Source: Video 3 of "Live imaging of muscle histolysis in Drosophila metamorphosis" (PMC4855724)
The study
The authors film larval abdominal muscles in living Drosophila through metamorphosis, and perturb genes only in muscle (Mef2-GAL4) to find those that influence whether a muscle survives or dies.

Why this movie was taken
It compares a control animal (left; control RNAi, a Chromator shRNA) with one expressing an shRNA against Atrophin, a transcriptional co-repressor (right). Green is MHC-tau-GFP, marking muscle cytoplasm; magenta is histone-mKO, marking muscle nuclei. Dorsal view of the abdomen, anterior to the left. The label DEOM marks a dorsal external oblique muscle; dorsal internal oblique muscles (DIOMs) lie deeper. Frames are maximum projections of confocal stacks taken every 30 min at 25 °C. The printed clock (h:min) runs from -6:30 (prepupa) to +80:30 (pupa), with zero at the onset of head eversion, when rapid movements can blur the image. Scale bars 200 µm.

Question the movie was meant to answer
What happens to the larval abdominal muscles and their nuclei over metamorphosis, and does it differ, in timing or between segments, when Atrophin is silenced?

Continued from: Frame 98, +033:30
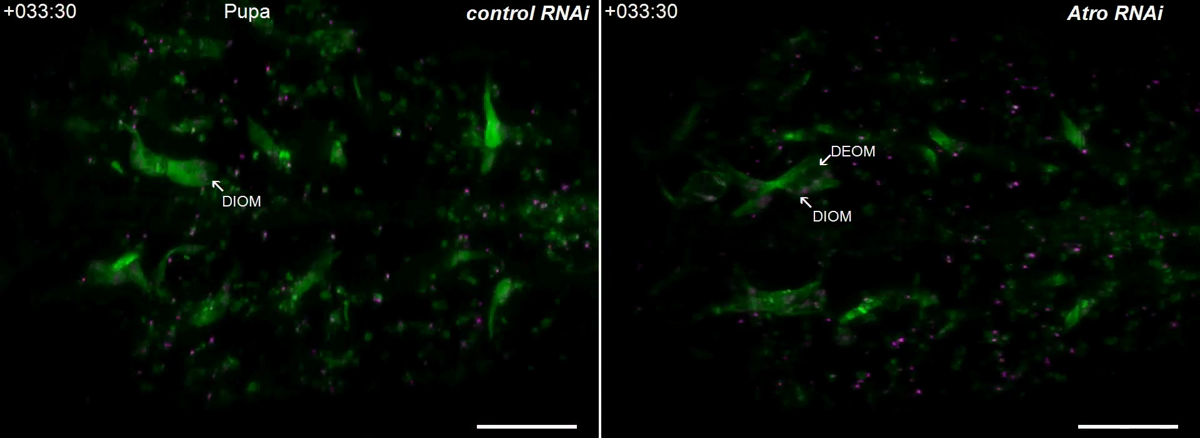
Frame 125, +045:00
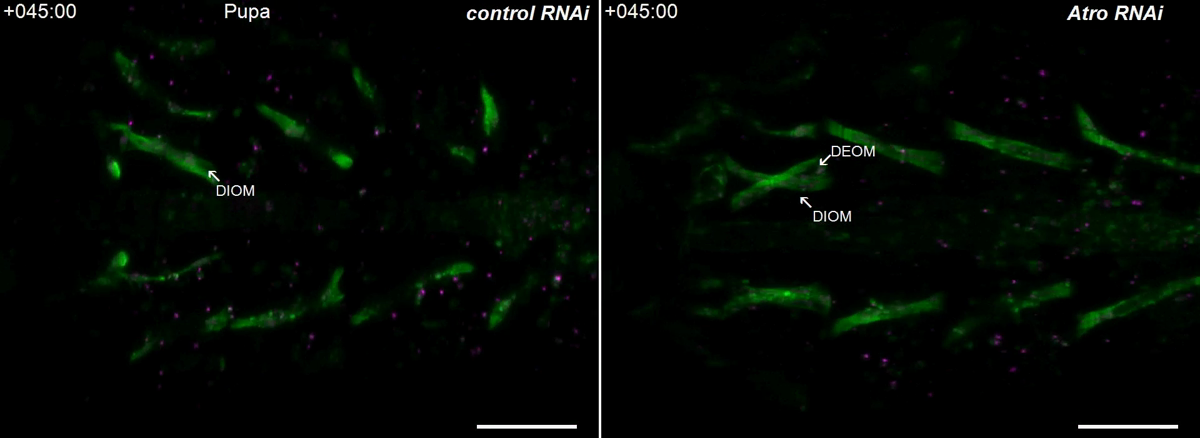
The surviving DIOMs regain a straight, segment-spanning shape while debris is cleared, most completely in the Atrophin-silenced animal. There, long posterior DIOMs reappear on both sides between +35:30 and +37:30, then become straight and sharp-edged by about +41:00. Such rapid recovery suggests a return to the scanned depth and loss of the elbows more than new growth; in other work control DIOMs shorten as their perpendicular extensions vanish between about +25:00 and +60:00 (PMC4785973). The stubs and pieces seen earlier were therefore mostly parts of living fibres.

In the control, the labelled DIOM straightens and slims by about +39:00, and others lengthen by +45:00. Several remain short, thread-like or rounded at one end, and some may be lost. Nuclei in the labelled DIOM and its neighbour lie grouped toward the middle at about +41:00 to +45:00, probably the central clustering of nuclei reported for this age, although some fibre ends are not visible.

Loose MHC-tau-GFP bodies become sparse in both animals and loose nuclei fewer, probably through phagocytosis. A faint tube, probably the dorsal vessel, shows along the midline, with debris gathered over its posterior part. The silenced animal's labelled DEOM still crosses its DIOM, strengthening the case for lasting rescue of that fibre, while its mid-abdominal DEOMs were only delayed.

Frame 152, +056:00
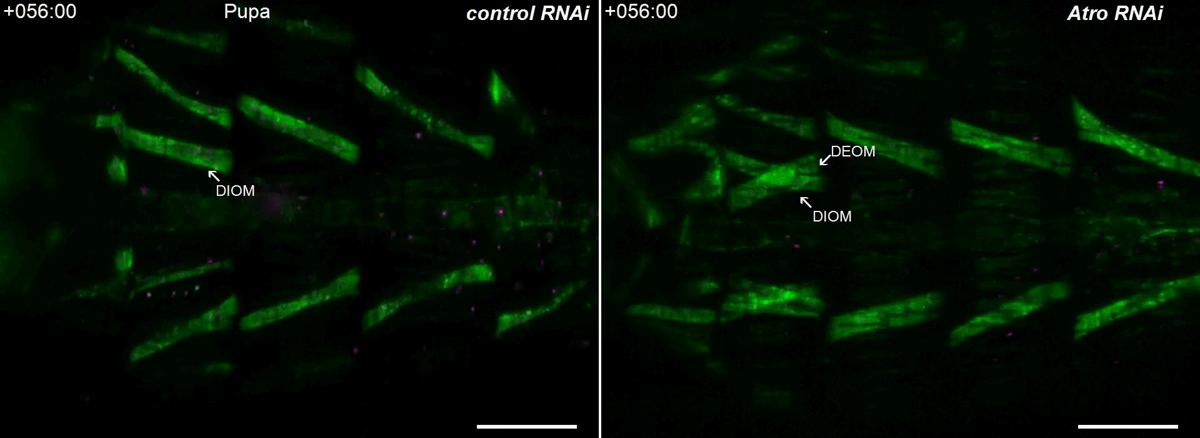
The surviving DIOMs are restored as complete, segment-spanning muscles in the control, hours after those in the Atrophin-silenced animal. A mid-abdominal control DIOM that looked like two pieces is continuous by +48:30, then straightens and broadens; the next posterior one is joined by a dim, beaded strand by +54:00 and nearly continuous by +56:00. Such fibres were probably thinned or partly out of the scanned depth. Another control animal shows similar recovery of faded DIOMs, by about +46:00 to +52:00. Nuclei in the mid-abdominal control fibre, earlier grouped, now lie in a row along it, as in other work, where they spread back toward the fibre ends after clustering (PMC4785973).

DIOMs are at their thinnest near the start of this interval and then widen in both animals, from about 27 to 34 µm at +47:00 to 32 to 49 µm at +56:00 in complete fibres. This matches the switch from atrophy to regrowth at about +50:00 in other work (PMC4785973); focus could contribute. Fine parallel fibres also appear dorsally, clearest in the silenced animal from +52:30, probably new adult muscles switching on MHC-tau-GFP.

Loose nuclei keep declining as debris is cleared. The silenced animal's labelled DEOM remains, thicker or brighter across its DIOM, further supporting rescue.

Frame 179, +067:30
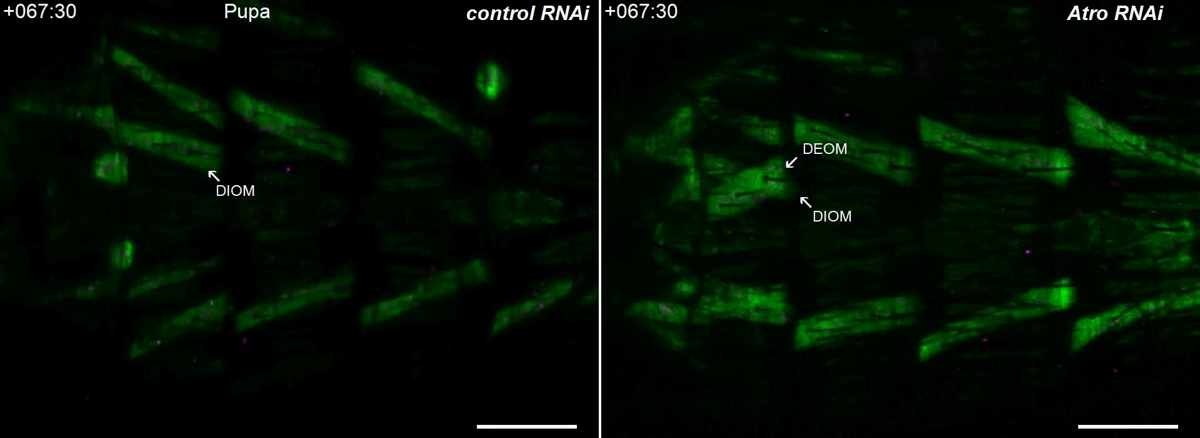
Surviving larval muscles are growing in width, and the spared DEOM shows no sign of dying. Measured DIOMs widen in both animals between +56:00 and +67:30, from about 37 to 56 µm and 32 to 43 µm in two control fibres and from about 42 to 55 µm and 49 to 62 µm in two silenced ones, so regrowth toward eclosion is at least as strong in the control. Beaded control fibres also become smoother. The labelled DEOM still crosses its DIOM, and the same segment across the midline also looks like a crossed pair. Two DEOMs may therefore be spared, suggesting that rescue depends on segment rather than one lucky fibre.

Not every control muscle recovers: the posterior lateral stub rounds into a compact oval by +63:30, probably a fibre that lost anchorage, as do short pieces beside the midline anteriorly. None visibly fragments.

Fine longitudinal fibres become clearer in both animals, supporting adult muscle differentiation. Sharp dark slits over the muscles, clearer after about +61:30, are probably pigmenting adult bristles blocking light, not tears. Later control dimming may likewise be optical. Loose nuclei are now rare, so clearance is nearly complete.

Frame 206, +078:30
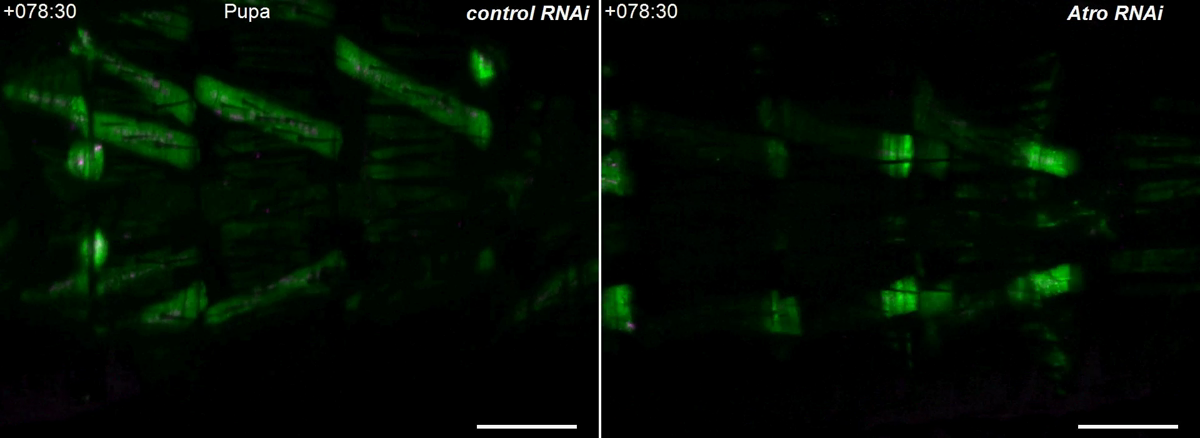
Regrowth continues in surviving control muscles, and the Atrophin-silenced animal starts moving as a pharate adult. Control DIOMs stay continuous and widen further, one from about 56 to 61 µm and the next from about 40 to 54 µm since +67:30. Their nuclei are again visible in rows from about +75:00, supporting an optical cause for the earlier dimming. Rounded remnants persist undissolved. Fading on one side by +78:30 accompanies a sideways body shift, so probably reflects rolling.

The silenced animal's labelled DEOM still crosses its DIOM without fragmenting at +73:00, when the opposite pair also forms a clearer cross, strengthening the case for two spared DEOMs. Between +73:30 and +75:00 the abdomen extends anteriorly, most in its front segments: the rear border of the DEOM segment moves forward by almost 300 µm and the next segment lengthens, before segments partly close up again by +78:30. This carries most of the spared DEOMs out of the field, so the lost label does not mean late death.

The remaining DIOMs of the silenced animal now show as bright posterior ends with faint shafts, on both sides in successive segments. Such repetition favours adult cuticle pigment, or air replacing moulting fluid, blocking light over simultaneous histolysis; contraction could add to the brightening.

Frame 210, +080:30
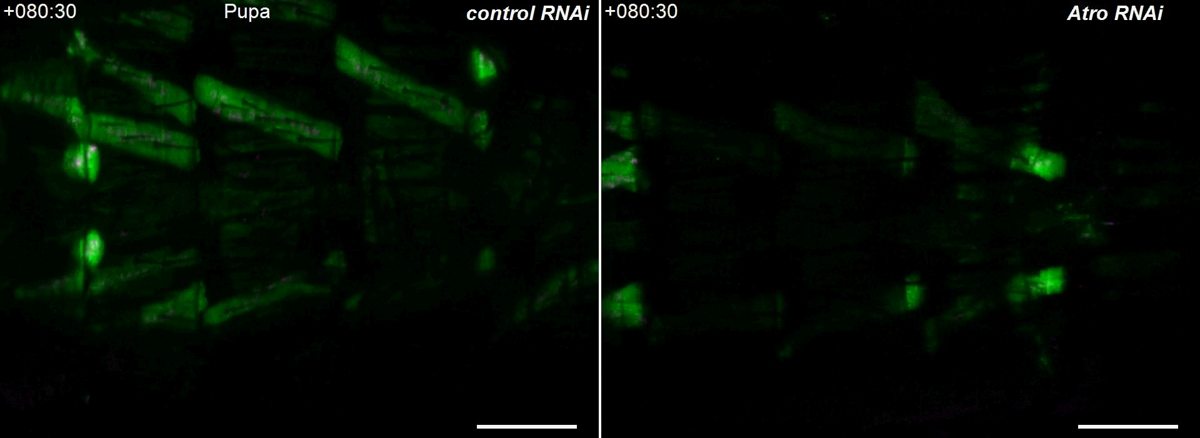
The Atrophin-silenced pharate adult is moving its abdomen back and forth, while the control's regrown DIOMs mostly hold position. In the silenced animal, the posterior fibre ends shift anteriorly until +79:30, return by +80:00, then move partly forward again. Their bright patches narrow and widen with each shift, together on both sides. Reversal within half an hour rules out growth or histolysis. Segments are probably telescoping, exposing varying lengths of muscle through paler cuticle between darkening plates; this makes contraction a less likely main cause of the brightening. Such movement fits a motor system nearing eclosion, though which muscles drive it cannot be told.

In the control, DIOMs on both sides develop dark gaps near their posterior ends at the same segment border, probably from a cuticle fold or pigment, although local detachment is possible.

The segment holding the spared DEOMs has largely moved beyond the anterior edge of the field, so their rescue is supported to about +73:00 and simply untested beyond. Across these two animals, silencing Atrophin left posterior DEOMs to die nearly on time, delayed mid-abdominal DEOM death and apparently spared one or two anterior fibres.

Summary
Larval abdominal muscles are multinucleate fibres that metamorphosis sorts, under ecdysone control in other work, into doomed DEOMs and persistent DIOMs, which become temporary adult muscles. Both animals began with intact layers at -6:30; posterior medial fibres failed just before head eversion at 0:00, when every segment shortened to little more than half its length. Control sarcolytes were present by +1:00, as medial DEOMs broke up; broad lateral muscle followed after about +11:30. Mid-abdominal Atrophin-silenced DEOMs held until about +7:00 to +8:00, then rounded and disintegrated. Debris declined over the next two days, probably through phagocytosis by unlabelled haemocytes. DIOMs elbowed toward the midline from about +15:00 in the silenced animal and +22:00 in the control, thinned and partly dropped out of view, then reappeared straight, by about +41:00 in the silenced animal and +56:00 in the control. They were about 27 to 34 µm wide near +47:00 and 43 to 62 µm by +67:30. Fine longitudinal fibres, probably adult muscles, were clear from about +52:30. By +80:30 the silenced pharate adult was moving, with cuticle pigment probably obscuring its muscles.

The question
The movie answers partly. Most DEOMs are destroyed and their nuclei dispersed with the fragments, whereas most DIOMs persist, thin and regrow; in control DIOMs nuclei group near the middle at about +41:00 to +45:00 and lie in rows by +56:00. Silencing Atrophin in muscle inhibits DEOM histolysis to a degree that depends on segment. In the most posterior visible segment, medial fibres failed at -0:30, within an hour of the control, and a bare DIOM showed by +3:00. In the middle, onset was delayed by at least six hours: compare +3:30 with +8:00 to +10:00. Anteriorly, one DEOM, and perhaps its opposite partner, survived to +73:00, crossing its DIOM (clear at +45:00), before the segment left the field. Completion of histolysis was not clearly delayed, since control lateral muscle broke down after +11:30. One animal per genotype leaves frequency and final outcome open.

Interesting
First, protection after silencing increases from tail to head. Anterior muscle may depend more on Atrophin to die, or posterior muscle may commit before knockdown matters. Confidence is moderate for the pattern, low for the cause. Score DEOM survival by segment in many animals, with a caspase reporter and measured Atrophin levels, and vary Hox identity.

Second, DIOMs can look broken at +22:00 to +33:30 and then be whole. Other work describes normal rotation toward the midline with transient perpendicular extensions (PMC4785973), and another control of this study shows similar elbowing, fading and return. The silenced animal ran earlier, but single animals vary. Confidence is high that most such gaps are not death, low for an Atrophin effect. Image deeper stacks with labelled tendon cells.

Third, rounded control muscle has two fates: a drifting midline mass vanishes between +24:30 and +26:00, whereas compact remnants, one formed by +63:30, persist to +80:30. Late detachment may fall past the window for death signals or be inaccessible to phagocytes. Confidence is moderate. Sever single fibres by laser at different stages and follow caspase reporters and labelled haemocytes.

